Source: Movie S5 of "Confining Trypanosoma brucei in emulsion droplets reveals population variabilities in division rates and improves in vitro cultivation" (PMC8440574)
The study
The authors enclose single bloodstream-form Trypanosoma brucei brucei (427 90-13) parasites in droplets of culture medium in fluorinated oil with surfactant. Droplets of 0.2, 0.5 or 2 nL are held as a monolayer in a sealed glass chamber about 60 µm deep, incubated at 37 °C, and the cells counted by eye.

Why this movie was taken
It belongs to a set of nine, three droplet sizes each filmed at 0, 24 and 48 h of incubation, used to judge which cells are alive by their movement. This one is most likely 0.5 nL droplets at 24 h. One transmitted-light view, ×10 objective, no drug treatment and no fluorescent marker. The round outlines are droplets. Cells were loaded at random at an average of 0.175 per droplet, so most droplets were expected to be empty. No clock or scale bar is printed; the frame interval is not stated.

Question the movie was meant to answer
Which droplets contain cells, how many, and do those cells move?

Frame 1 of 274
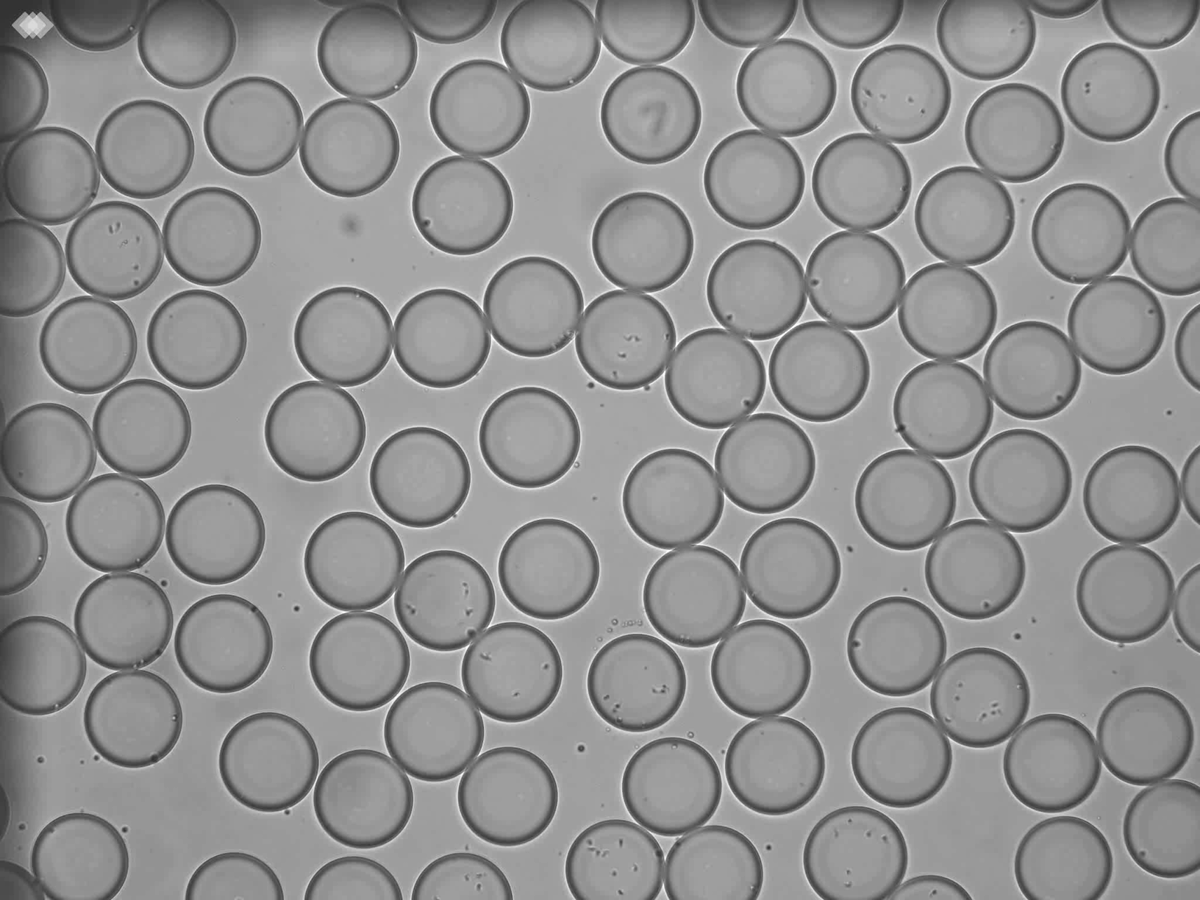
Each water-in-oil droplet is a tiny closed culture, in which a founding *Trypanosoma brucei* and its daughters share one pool of medium. The bloodstream-form parasite swims with a single flagellum attached along its body, whose beat, normally running from tip to base, pulls the cell flagellum-first. Dynein motors power the beat with ATP, which this stage makes almost entirely by glycolysis, so sustained beating means that energy supply still works. In other work, removing axonemal proteins kills this stage, yet dynein mutants that beat without propulsion still grow in culture (PMC6002391). Beating is therefore a better label-free sign of life than travel.

At this moment most droplets hold no obvious parasites, while about twelve of roughly 90 contain small, dark, often elongated bodies, usually several together. That scarcity fits random loading at 0.175 cells per droplet, which predicts about 16% occupied, mostly by one founder. The groups are therefore probably clones. At a flask doubling time near 6.8 h (PMC2781010), 24 h would turn one cell into about 12; most droplets here show fewer, about four to eight, which suggests slower growth, losses or hidden cells. Lone specks at droplet edges are uncertain, since similar particles lie in the oil. One still frame cannot show which cells are alive.

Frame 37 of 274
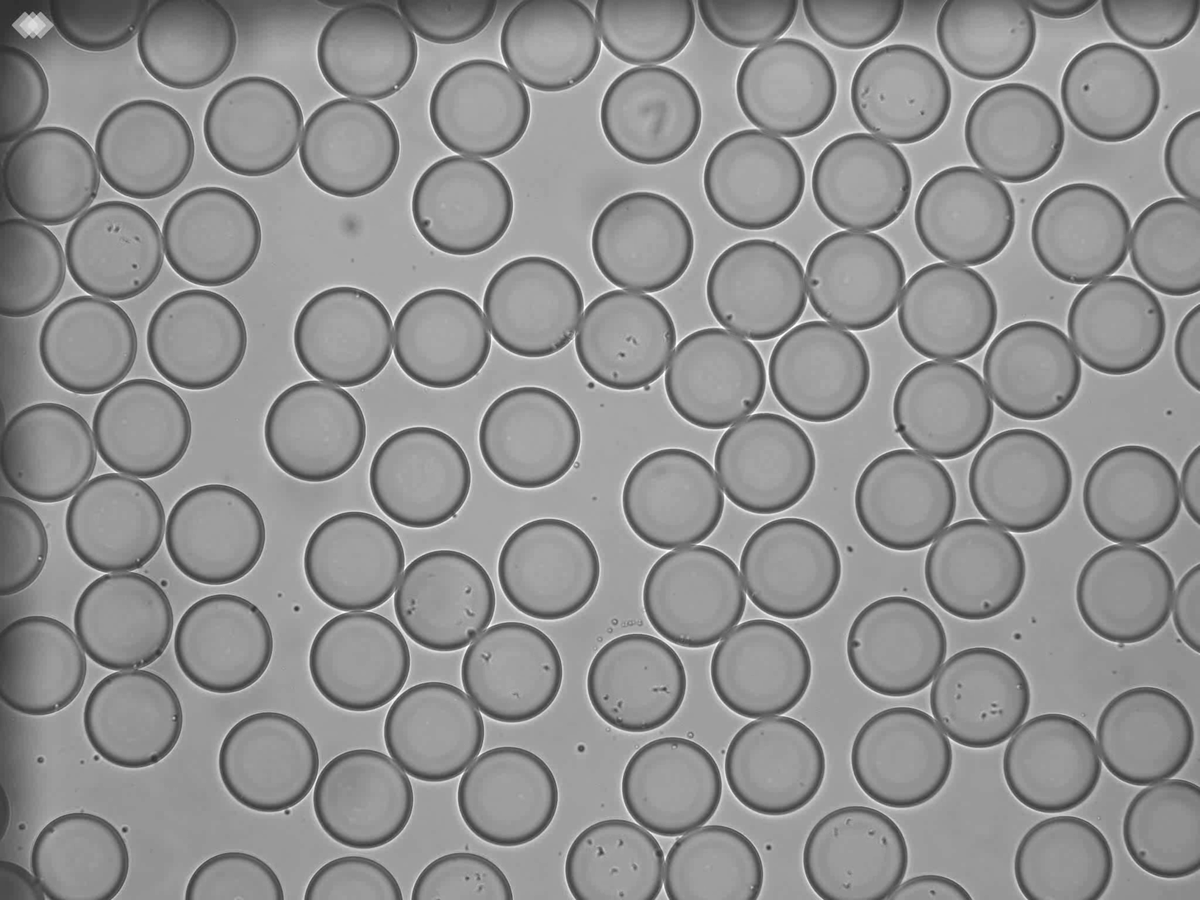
The parasites in the occupied droplets are alive and propelling themselves. In several groups, the dark bodies have changed position and orientation relative to one another, while the droplets and the specks in the oil have stayed put. Stage drift would shift everything together, and flow inside a droplet would tend to carry neighbours along similar paths, so this independent reshuffling points to each cell's own flagellar beat. Diffusion should be slow for a body this long, though the unstated frame interval prevents a firm comparison.

Many cells stay in the same part of their droplet. In other work, bloodstream forms alternate short forward runs with beat reversals and tumbling, which gives vigorous motion but little net travel; that probably applies here, although individual beats are not resolved.

The lone specks on the rims of otherwise empty droplets have not moved, so they are more likely debris than swimming parasites, though an immobile or dead cell would look the same. No division is evident.

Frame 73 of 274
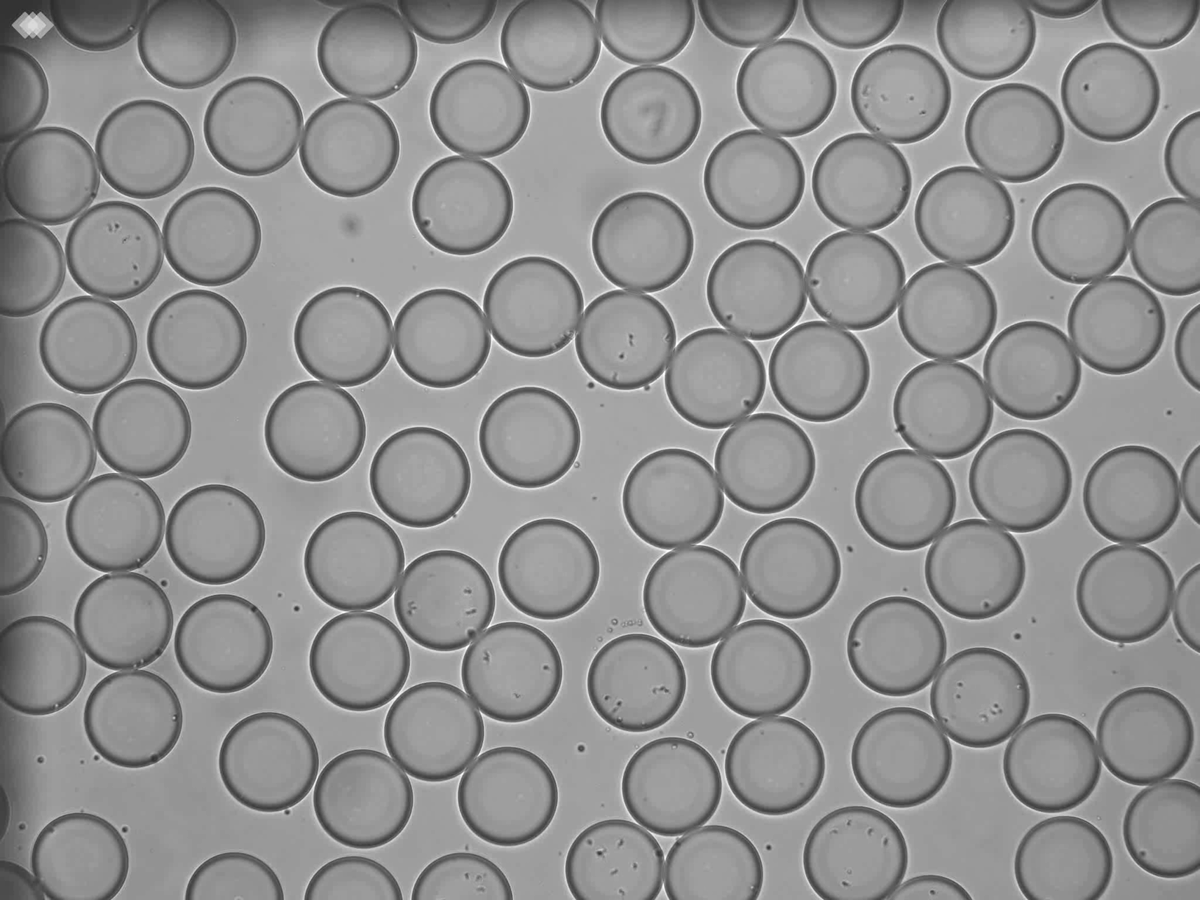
The parasites keep beating, but they make little headway. Within the occupied droplets the bodies again change angle and spacing, yet the groups keep to the same part of their droplet, as do the cells near the middle of one centrally placed droplet. This fits tumbling and beat reversal, though recently divided daughters may also still lie close together or partly joined: in other work, trypanosomes split lengthwise from the flagellar end and stay attached at their posterior tips until late. These frames cannot resolve such joins.

The vigour differs between cells. In the lower-right droplet two neighbouring bodies hold their place while their companions rearrange, but their outlines lengthen and shorten clearly more than the fixed specks flicker. They are therefore probably beating without progress, perhaps near the interface, rather than dead.

No parasite visibly crosses into the oil or another droplet, so each group remains isolated. The lone rim specks in the otherwise empty droplets still do not move.

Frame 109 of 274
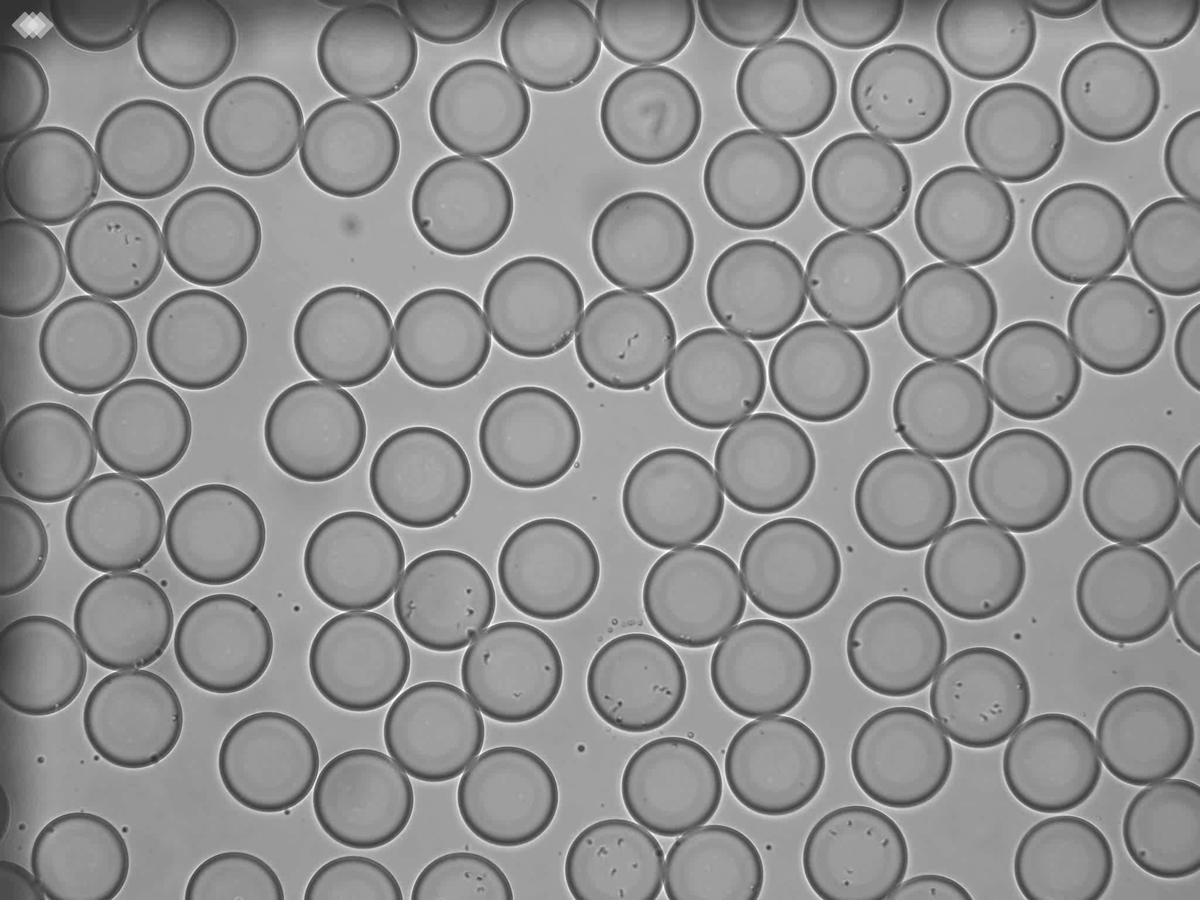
The parasites go on beating on the spot, with no lasting change in how many each occupied droplet appears to hold. In the centrally placed droplet, the cells near the middle have regrouped into a slanting file. They could be separate swimmers passing close together or daughters still joined, and at this magnification the two look alike.

A more informative case is the sparse droplet near the upper right, where a compact dark body splits into two lobes from about frame 91 while staying in nearly the same place. The body had two lobes in the opening frames too, until about frame 29, so this is a return to an earlier posture and not a new division. Probably a long or late-dividing trypanosome is rolling, or two overlapping cells are moving apart. Either way, this droplet seems to hold only one or two cells while others hold many. If it was also seeded at the start, its founder divided late or rarely, or siblings died or lie out of focus. Motility therefore shows that a cell is alive, but not that it is proliferating.

The rim specks in the otherwise empty droplets remain fixed.

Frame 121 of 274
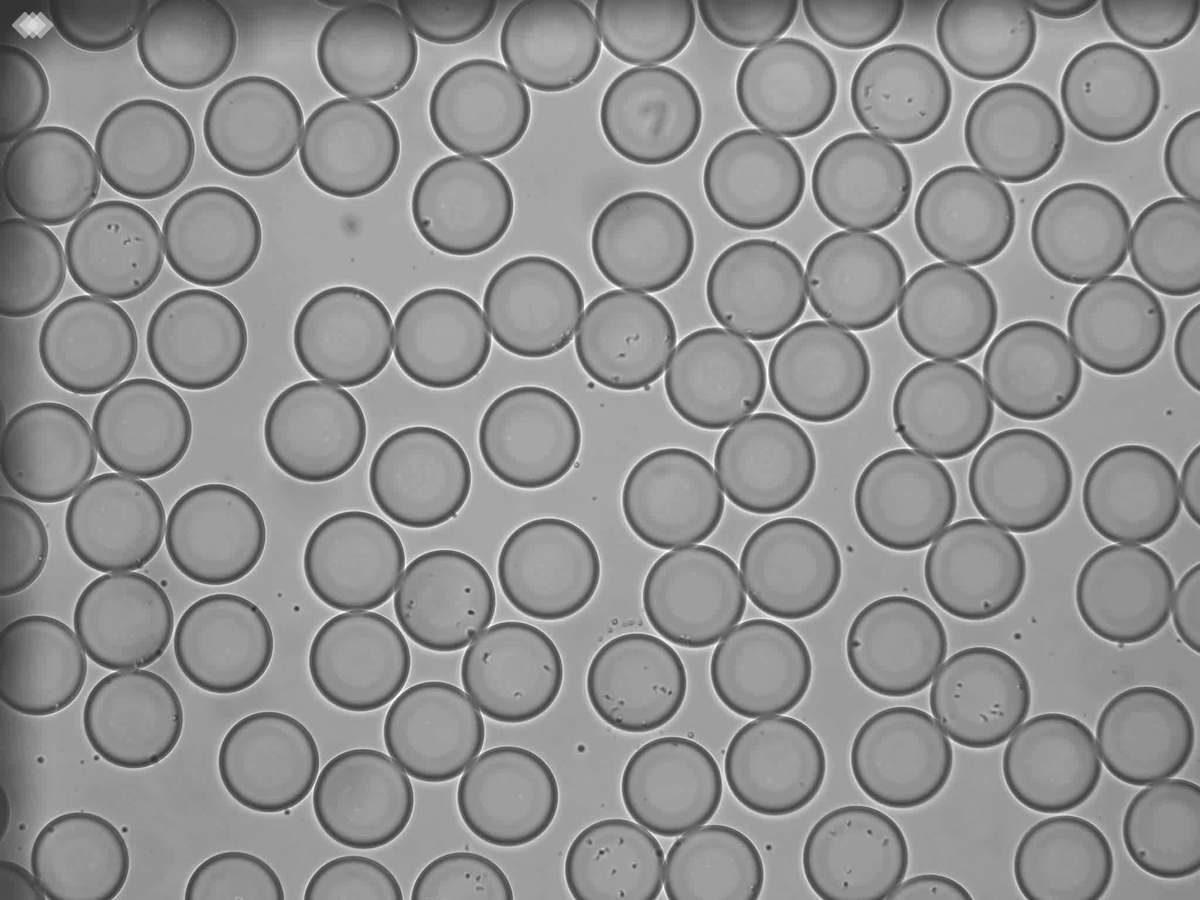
The trypanosomes keep turning and beating, and the slanting file near the middle of the central droplet has broken up. Its upper cells bend into a looser, wavy pair while the lower cell flattens and swings. The file was therefore a passing arrangement of flexing bodies, not a rigid chain; whether any of those cells are late-dividing daughters is still open, because joins this fine are not resolved.

In the occupied droplet near the left edge, the parasites have also changed spacing and angle independently, as expected if each is driven by its own flagellum. In the droplet just left of the lower centre, two separated bodies hardly travel, but they do not lie still: one passes from a dark, compact outline to a paler, longer one, and the other bends. This is probably beating in place, as the fixed specks nearby show no such change.

The neighbouring droplets with only a rim speck show no independent movement: each speck stays fixed relative to its droplet, which again favours debris or a non-motile cell. No division or clear change in cell number is visible.

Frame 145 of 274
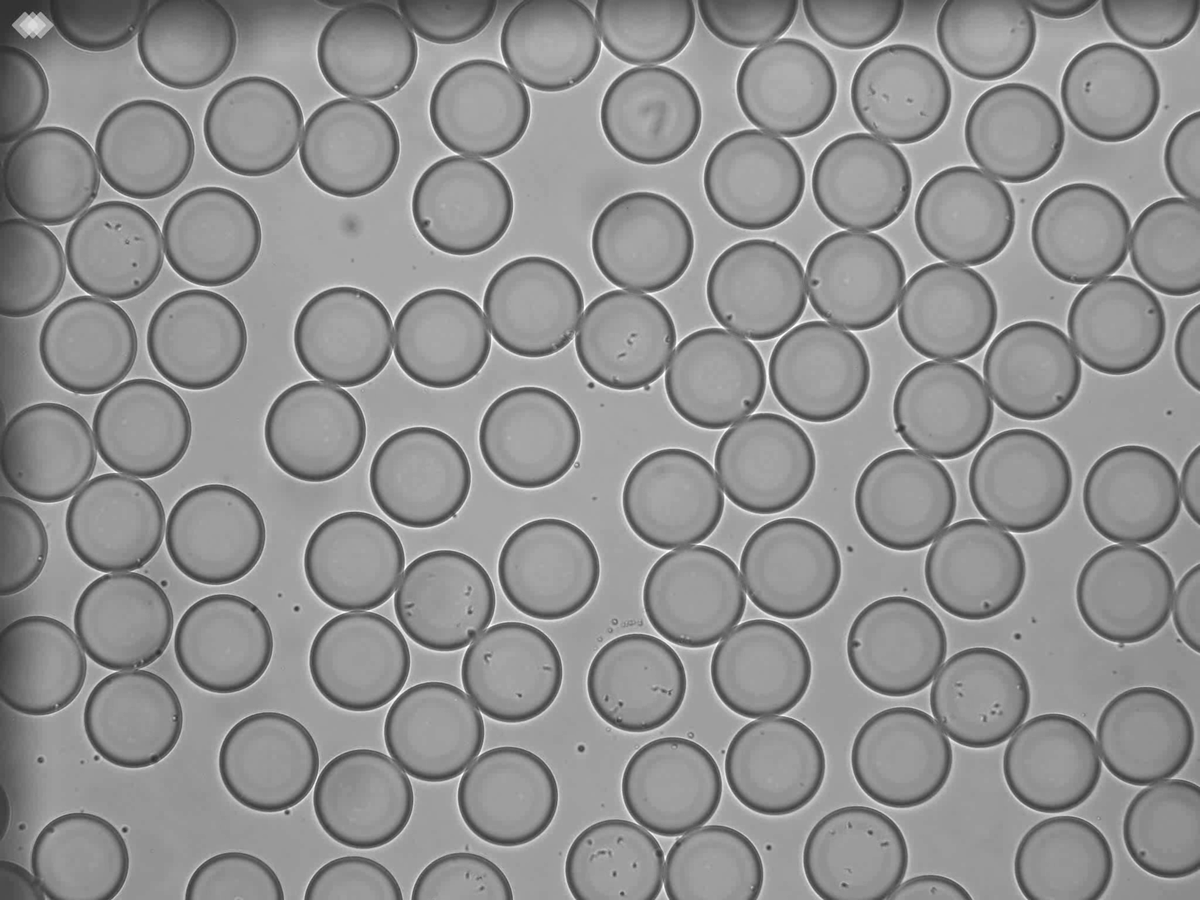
The trypanosomes are still beating with little net travel, and the centrally placed droplet shows how persistent their grouping is. Its cells drew into a slanting file again midway through this interval, then opened into a looser cluster, all within the same small region. Repeated realignment could come from chance meetings of confined neighbours, from incompletely separated daughters pivoting about a posterior join, or from swimmers that tumble too often to disperse. The magnification cannot separate these.

In the well-populated droplet near the top right, the parasites also changed spacing and angle independently, so active beating, and the glycolytic ATP supply behind it, probably persists there too. The two separated bodies in the droplet left of the lower centre still made almost no headway, but both kept bending and shortening, as much as many cells elsewhere, so they are probably alive.

Rim specks in the otherwise empty droplets held their places, with no clear change in cell number.

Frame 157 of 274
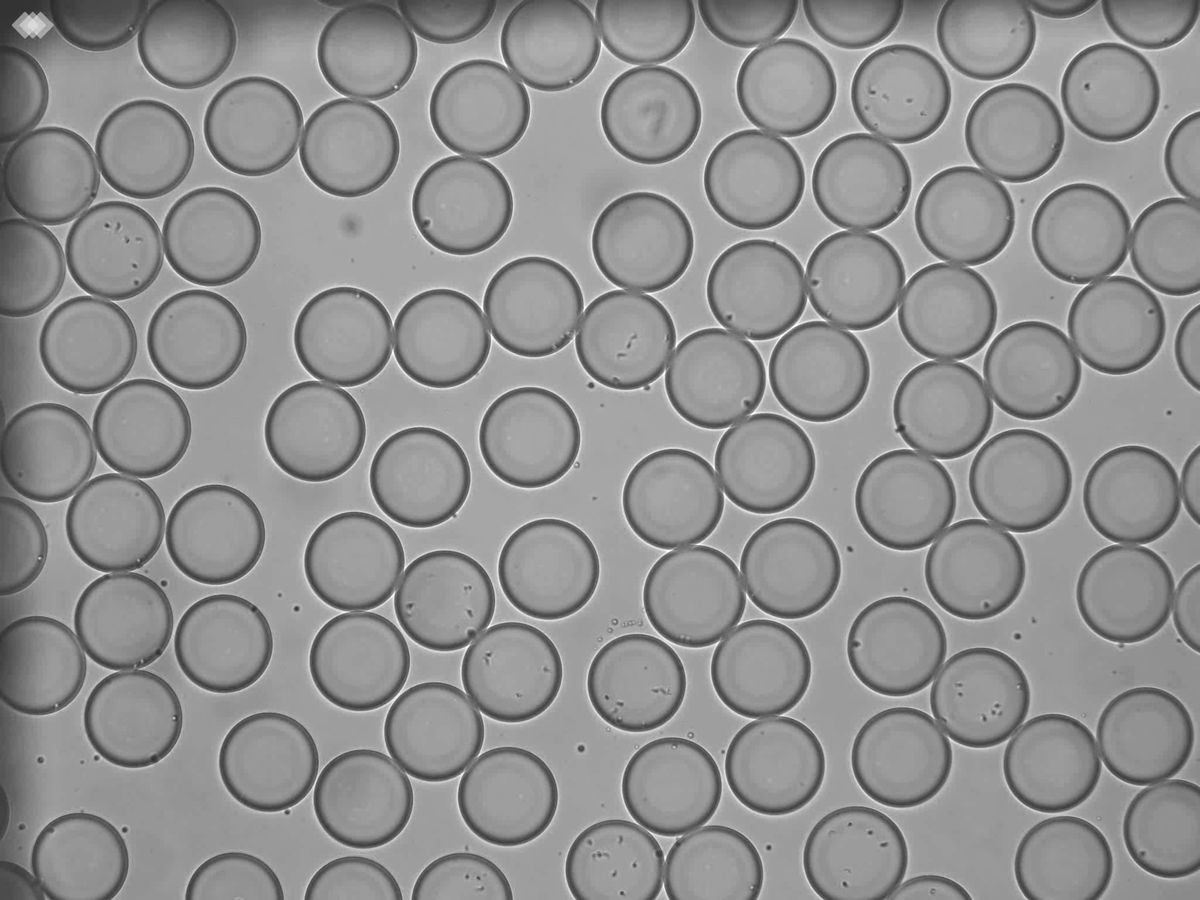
The trypanosomes keep beating without dispersing, and the centrally placed droplet shows it best: its loose cluster tightens into a slanting file partway through and is still roughly aligned at the end. This is the third time the same few cells have lined up in the same region. Repetition makes pure chance less likely and favours something that keeps them close, probably late-joined daughters or frequent tumbling, though no join is resolved.

In the sparse droplet near the upper right, the two-lobed body is compact again from about frame 150. That reversal supports one cell rolling, or two overlapping, and argues against a completed division.

In the droplet left of the lower centre, the separated bodies change outline and angle with little travel. Specks at the rims and in the oil stay unchanged over the same frames, so a focus shift is unlikely and beating in place is the best reading.

Cell numbers show no clear change, and rim specks in otherwise empty droplets stay fixed.

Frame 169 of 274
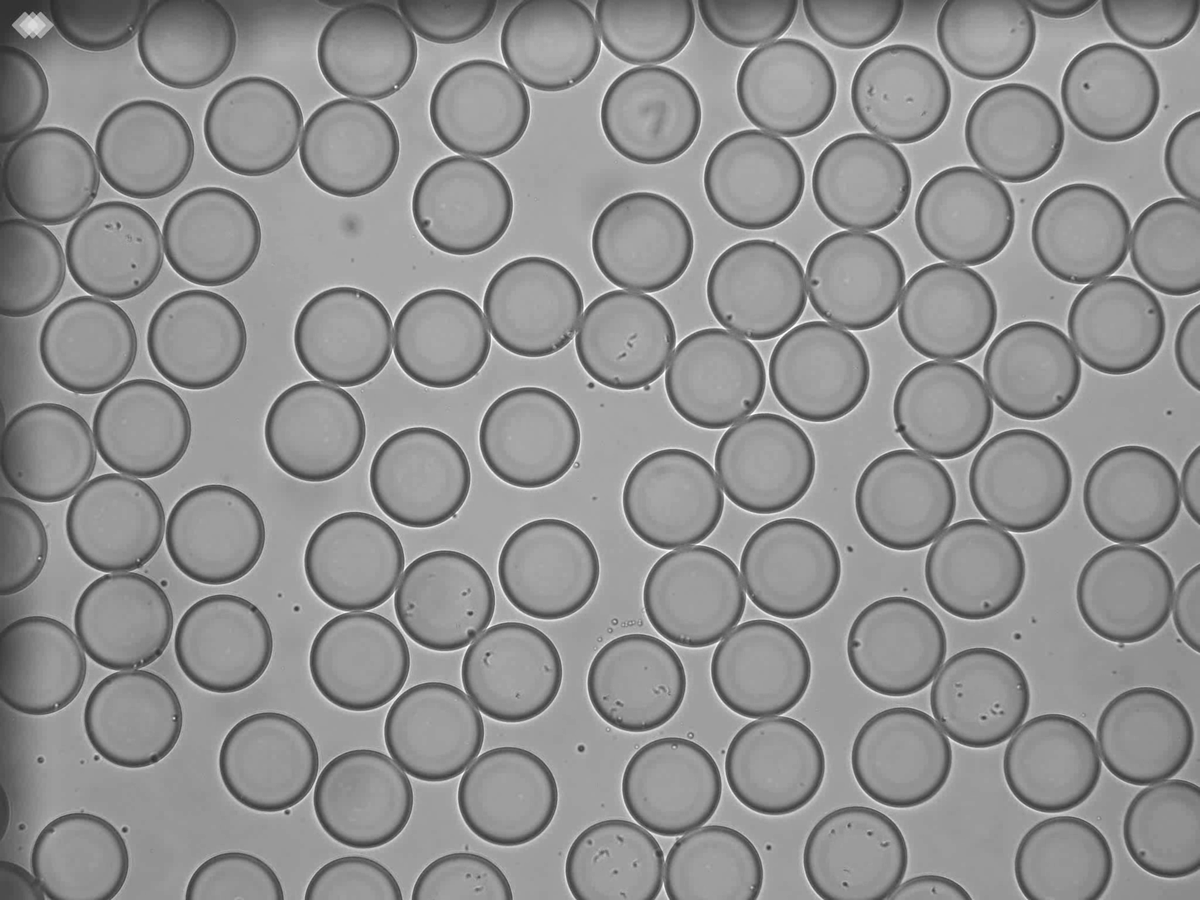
The trypanosomes are still spending energy on movement that carries them almost nowhere. In the centrally placed droplet the few cells change angle and spacing but remain a slanting group in the same region, so whatever holds them together persists; joined daughters and frequent tumbling both remain possible. The cells in the well-populated lower-centre and top-right droplets also rearrange independently.

Continued beating is notable given the crowding. If these are 0.5 nL droplets, the seven or so cells in a full one amount to about 1.4 × 10⁷ per mL, above the few million per mL that usually limit flask cultures. The cells' fuel has therefore probably not run out. Their beating says less about oxygen, since lowering oxygen did not change trypanosome motility in other work (PMC3499580); the fluorinated oil may still help by supplying some.

The sparse upper-right droplet's body stays compact, giving no sign of division. Specks in the otherwise empty droplets remain fixed, and cell numbers show no clear change.

